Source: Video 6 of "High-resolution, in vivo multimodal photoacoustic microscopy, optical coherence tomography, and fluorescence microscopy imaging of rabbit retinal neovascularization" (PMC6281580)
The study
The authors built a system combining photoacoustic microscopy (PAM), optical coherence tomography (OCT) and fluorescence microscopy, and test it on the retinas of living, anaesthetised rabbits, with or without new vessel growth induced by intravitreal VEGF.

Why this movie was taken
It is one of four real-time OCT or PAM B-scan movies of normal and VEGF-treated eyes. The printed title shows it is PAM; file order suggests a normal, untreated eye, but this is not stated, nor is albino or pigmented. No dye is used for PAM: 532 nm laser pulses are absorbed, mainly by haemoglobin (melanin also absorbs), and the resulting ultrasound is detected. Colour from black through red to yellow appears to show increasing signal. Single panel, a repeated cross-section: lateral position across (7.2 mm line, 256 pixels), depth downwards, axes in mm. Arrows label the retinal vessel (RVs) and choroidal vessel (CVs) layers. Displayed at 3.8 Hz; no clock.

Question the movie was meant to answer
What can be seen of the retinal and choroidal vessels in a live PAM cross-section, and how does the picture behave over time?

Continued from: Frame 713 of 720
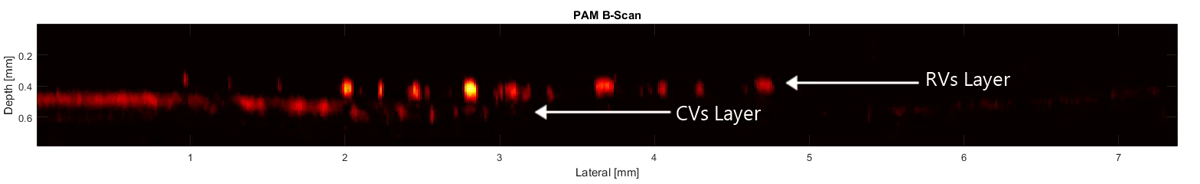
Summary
Two circulations feed this rabbit retina: inner retinal vessels, probably in a medullary ray, and the choroid, about 0.1 mm deeper at the sides and nearer 0.2 mm beneath the cluster. Haemoglobin in both absorbs the 532 nm pulses, so blood supplies the signal, although melanin may add to the deeper band. Each scan is held for about eight file frames, so the movie holds 86 scans, about 23 s at 3.8 scans a second. Both beds stayed perfused throughout. The main retinal vessels, strongest near 2.8 mm, kept their order and approximate calibre.

The eye wall's position changed in two ways. Slowly, most vessels slid sideways by about 0.08 mm over the first 9 s and then came almost all the way back, while the one near 4.7 mm moved about half as far. Quickly, retina and choroid switched between deep and shallow positions, usually 0.02–0.03 mm apart, with every scan. That alternation was weak at first and again near frame 580, but never lost step. Small vessels and neighbouring choroid came and went with the two motions. Re-cutting of the same vessels explains this better than constriction or lost perfusion.

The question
The movie answers partly. Live PAM clearly separates the retinal vessels as spots from the choroid as a deeper band, without dye, in every frame shown. It resolves single retinal vessels but not most choroidal vessels, and the choroid is faint beneath the cluster and on the far side. Frames 1 and 713 show that the picture is stable overall; frames 501 and 535 show deep scans with fuller choroid near 1.1 mm and brighter choroidal spots under the near side of the cluster, while frame 409 shows a shallow scan with thinned choroid near 1 mm. The movie cannot measure flow, oxygenation or pulsation, distinguish arteries from veins, or establish whether this eye received VEGF. No new growth is seen, but 23 s is far too short to test it.

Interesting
1. The choroid is dim even between the retinal vessels of the main cluster. Myelinated fibres may scatter the light, or the choroid may be sparser there; some deep spots may be echoes. I am moderately confident that scattering contributes. Registered OCT, choroidal angiography and histology on the same line would test this.

2. A choroidal gap follows the vessel near 0.9–1 mm, often narrowing as it does. Haemoglobin shadowing is likely, but the wider gap near 1.2–1.3 mm persists when the vessel above it fades, suggesting vessel-poor strips between choroidal vessels. I am fairly sure of shadowing and less sure of the strips. Dense parallel scan lines, plus a wavelength that haemoglobin absorbs weakly, would separate them; if pigment permits, melanin should help reveal the shadowed layer.

3. The scan-by-scan alternation lies at half the scan rate, near 1.9 Hz, far too fast for breathing. A heart beating steadily near 114 a minute could cause it, somewhat below the 150–220 reported in rabbits under ketamine- and xylazine-based anaesthesia (PMC12702160); so could alternate sweeps following slightly different lines. The study's PAM movie of an eye presumed VEGF-treated lacks it and shows a slower wave of about 5 s instead, while the companion OCT movie of a presumed normal eye shows fast depth oscillation of similar size. I am sure of the alternation but not of its cause. A faster or differently timed scan with simultaneous ECG and respiration recording would identify the driver and reveal any true choroidal volume pulse.

